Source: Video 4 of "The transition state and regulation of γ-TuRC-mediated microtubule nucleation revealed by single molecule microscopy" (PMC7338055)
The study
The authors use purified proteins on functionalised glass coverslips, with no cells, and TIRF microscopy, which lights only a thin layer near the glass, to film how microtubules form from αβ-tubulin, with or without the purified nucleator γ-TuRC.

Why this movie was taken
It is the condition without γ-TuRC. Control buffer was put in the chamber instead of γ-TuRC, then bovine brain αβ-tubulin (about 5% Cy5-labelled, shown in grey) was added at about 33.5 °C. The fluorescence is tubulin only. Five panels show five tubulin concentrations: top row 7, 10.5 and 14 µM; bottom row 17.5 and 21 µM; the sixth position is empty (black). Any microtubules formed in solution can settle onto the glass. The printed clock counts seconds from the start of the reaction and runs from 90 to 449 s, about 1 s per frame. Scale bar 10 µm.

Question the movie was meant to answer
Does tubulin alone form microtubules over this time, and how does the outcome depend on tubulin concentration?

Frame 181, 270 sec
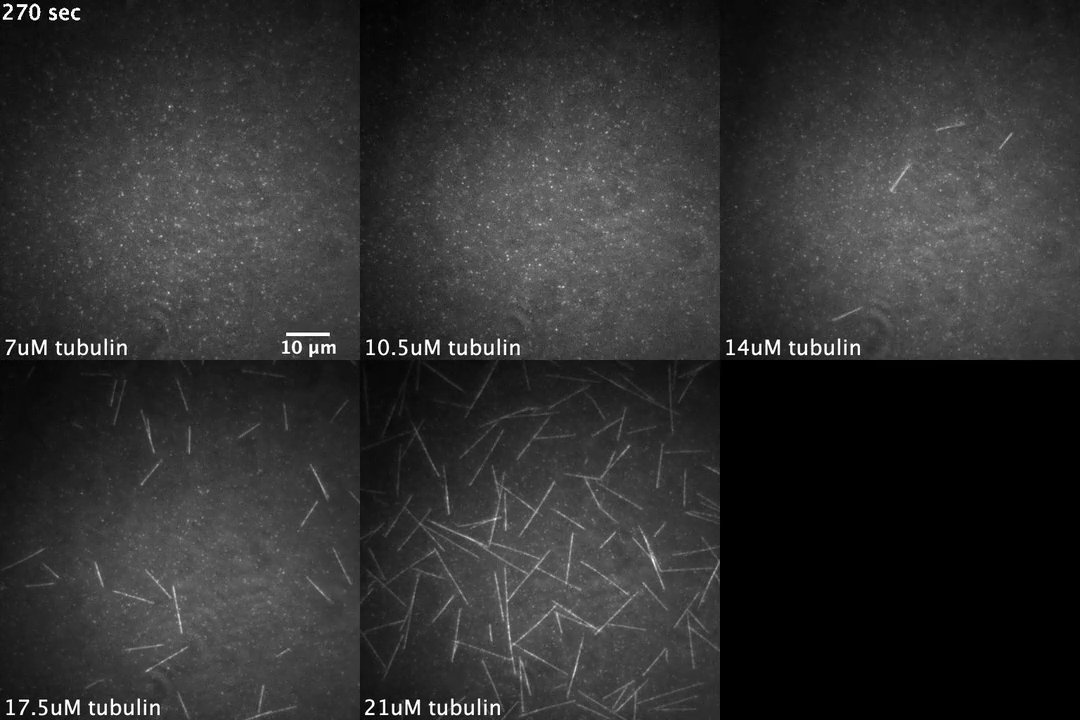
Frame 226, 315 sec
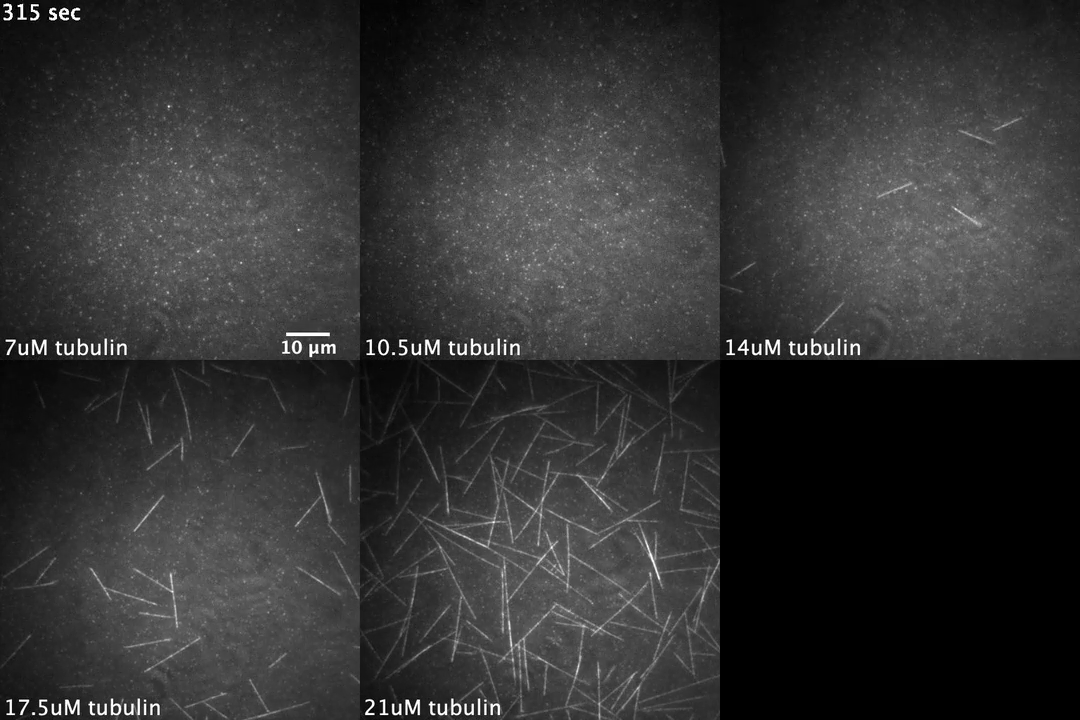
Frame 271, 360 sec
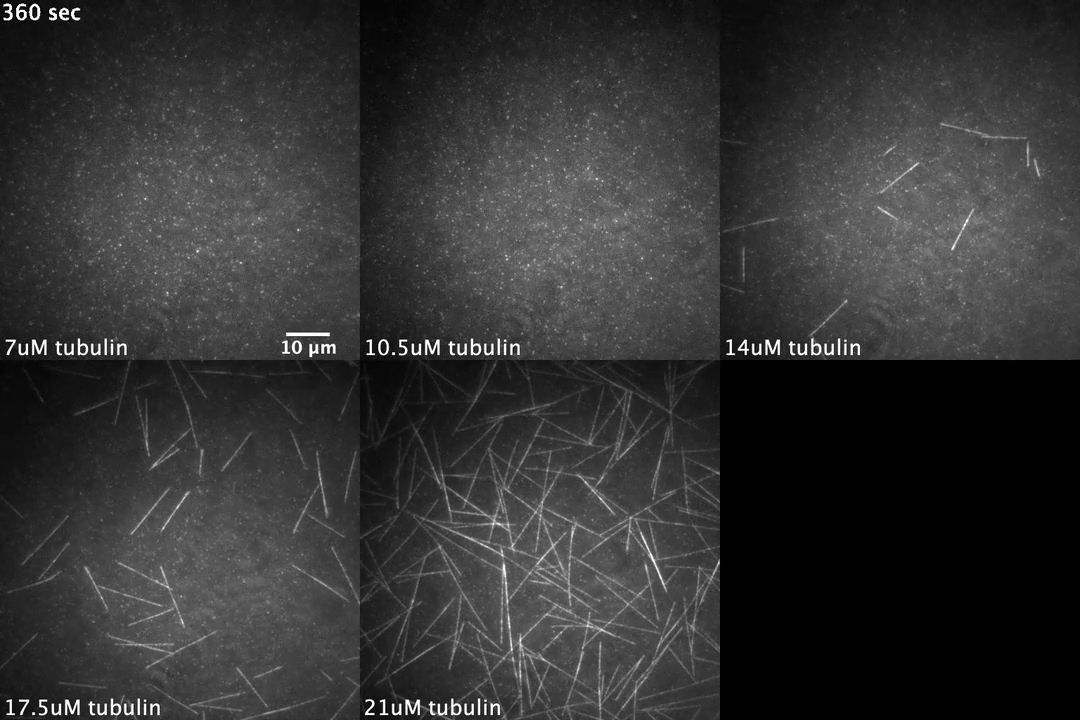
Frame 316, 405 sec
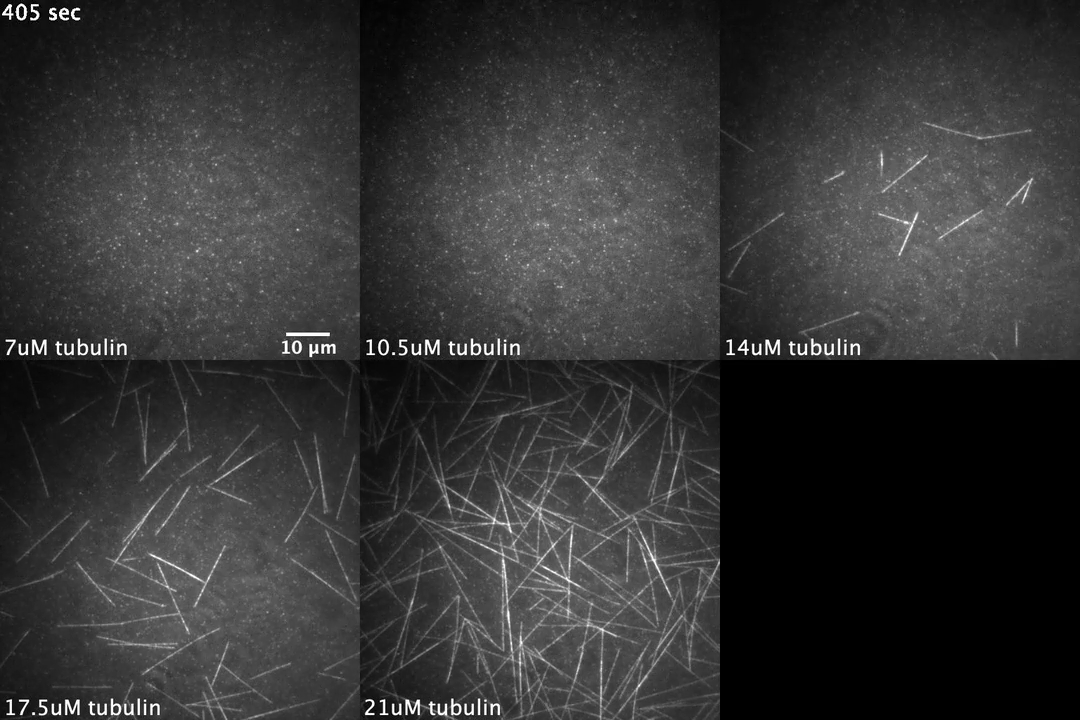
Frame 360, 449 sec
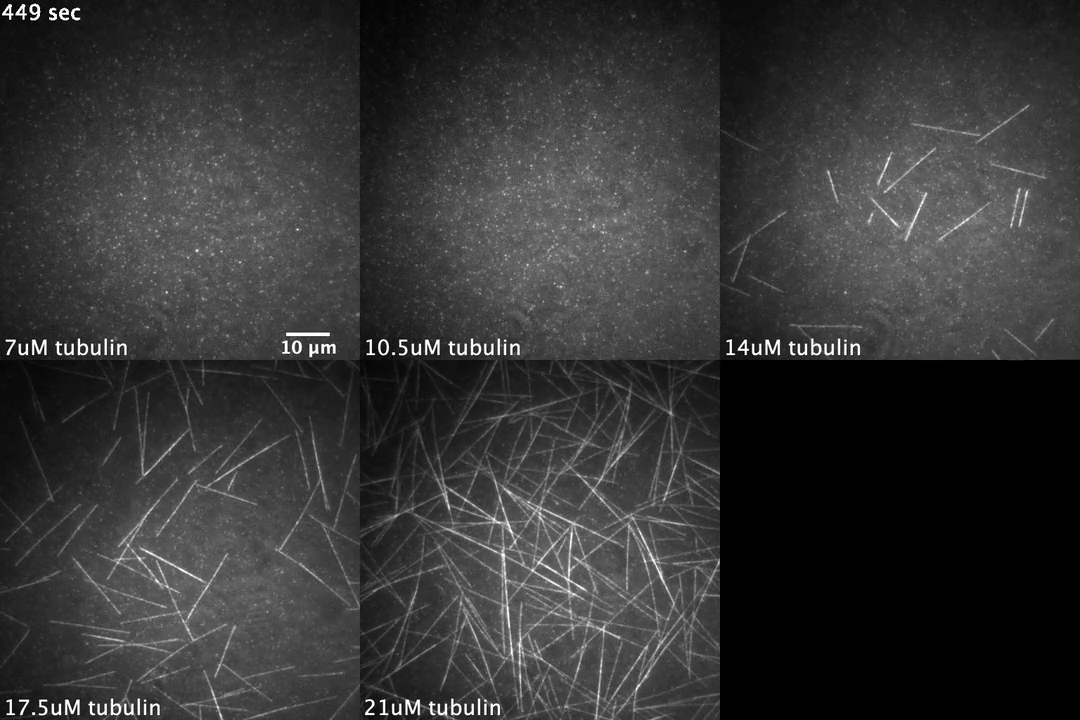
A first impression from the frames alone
Microtubule ends meet unusually often in a sparse field. Seen: with fewer than about 20 microtubules, at least four associations appear in roughly 100 s, most involving an end. They are a hinged end-to-end pair (from about 346 s), a '<' pair sharing a tip (about 366-387 s, then separated), a T-like contact (from about 397 s) and a V that later opens into a parallel pair. Inference: about 16 randomly placed rods of about 8 µm in a field about 80 µm wide should give roughly one crossing or fewer, and even fewer tip contacts. Tips may be preferentially sticky, perhaps through open or flared protofilament ends, or surface patches may gather neighbours. End-to-end annealing is known, but reversible hinge-like tip contact is a different behaviour. The sample is small and the pairs were picked by eye.

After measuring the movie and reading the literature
Drifting microtubules meet end-first, without clear sticking
In one sparse field of 19 tracked microtubules, drifting and growing rods met end-first and never crossed, and their tips moved separately while touching, so sticky ends are not shown, although tips did linger together more than simple hard rods would.

Two things first. My preferred model, hard rods blocking one another, under-predicts the tip contacts, and I did not run a sticky-tip simulation, so the strength of bond I could detect is unknown.

Microtubules that form in solution are pressed onto the glass by depletion forces (Methods), where they drift, swing and grow. The first reader saw them meeting end-first too often in the 14 µM field. The contacts are real: the hinge, the '<' pair, the T and the V. I tracked 19 rods.

There are 1.8 contacts per frame. Rods thrown at random and free to cross give 1.4-2.3, but rods forbidden to cross give only 0.4-1.3. What stands out is the kind: no crossings in 104 consecutive frames, where 0.6-1.1 per frame are expected, and tip-tip contact of 0.62 against 0.1-0.35. Simulated hard rods with measured diffusion and growth give 0.18-0.28. The tip excess comes mostly from three pairs.

Are those tips bound? In the hinge pair, touching tips are uncorrelated (0.01) and still move 0.72 µm relative to each other each second, against 0.88 apart; contacts open after 1-12 s. In the T pair one rod slides past the other's tip. Tracking error at the steadier tips of slow rods is at most about 0.2 µm. Sliding trajectories in time by up to ±12 s leaves tip-tip at 0.56, as shared wander zones would, though it falls to 0.45 at ±25 s.

Other measurements point to weak coupling: relative motion is somewhat lower in most contacts, one tip-side contact lasted 40 s, and nearby centres move together slightly (0.20 in contact, 0.02 far away). Pushing or weak depletion attraction would both do this. Fixed patches are unlikely for the hinge and I/J pairs, whose contact points roam, but not excluded for the others.

In one frame at 17.5 µM I found no tip-tip, five tip-side and three crossing or overlapping pairs among 37 rods. That fails to repeat the tip excess, but zero is within chance, and the crossings mean exclusion is not confirmed there.

I conclude that in this one field end-first meeting without crossing is seen; exclusion and partial confinement as causes are inferred. Sticky tips are not supported, nor fully excluded. The paper shows such contacts in Figure 3A without comment. Steric exclusion in thin layers is standard in models, and annealing is known. Several sparse fields, faster imaging, polarity marks and a sticky-rod simulation would decide it.

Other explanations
1. Weak attraction along sides or between near rods by depletion, about 22%. For: excess over hard rods, centre correlation 0.20, MN 40 s, FG 13 + 11 s, IJ parallel, crowding agent. Against: G slides along F's tip, tips move nearly independently; no side-side contact scored.

2. Preferentially sticky tips, about 10%. For: tip-tip excess in 3 pairs. Against: no tip co-motion in those pairs; no tip contacts at 17.5 µM, a weak test. Bonds under about 1 s, or weak ones, are not excluded.

3. Adhesive patches on the glass as sole cause, about 5%. Against: contact positions roam 0.5-1.9 µm in AB and IJ. For: they roam only 0.1-0.6 µm in EF, FG, MN, RS and CI, so patches are not excluded there; P, Q and N barely move.

4. Tracking, drift or overlap artefact: unlikely, about 3%. A gap under the optical limit cannot be told from touching.

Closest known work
Nearest opened: PMC7655122 (passages). Same: microtubules forbidden to cross in 2D and with steric interactions in thin 3D. Differs: simulation with motors, dense networks. Left as new: only a measured count of end-first contacts in one motor-free sparse field.

PMC4999061 (passages): end-to-end annealing of taxol microtubules over hours. Same: ends meet. Differs: permanent joining inferred from lengths and two colours, stabilised polymers.

PMC2114097 (Rothwell 1986): not available, known only through PMC4999061.

PMC9958361 (abstract): simulated crowding-like attraction and length in active networks. PMC7387542 (abstract): flared growing tips.

I found no paper scoring reversible tip contacts of growing microtubules; the search covered open titles and abstracts only.

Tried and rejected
Reader's expectation of one crossing or fewer plus even fewer tip contacts: too low if crossing is allowed (1.4-2.3 in total), but fair for rods that cannot cross (0.4-1.3). Stage drift: rejected. Single fixed spot: rejected for AB and IJ only. Rigidly bound hinge: rejected by tip motion. Free crossing: P 0.005 at 14 µM, not rejected at 17.5 µM. Not run: sticky-tip positive control, a null with confined (sub-diffusive) rods, scoring of anchored movies, replicates of this assay (not supplied). Hard-rod simulation limits: centre-symmetric growth, rods grown into overlap are released, no hydrodynamics. P values treat the eye-picked field as typical and are optimistic.

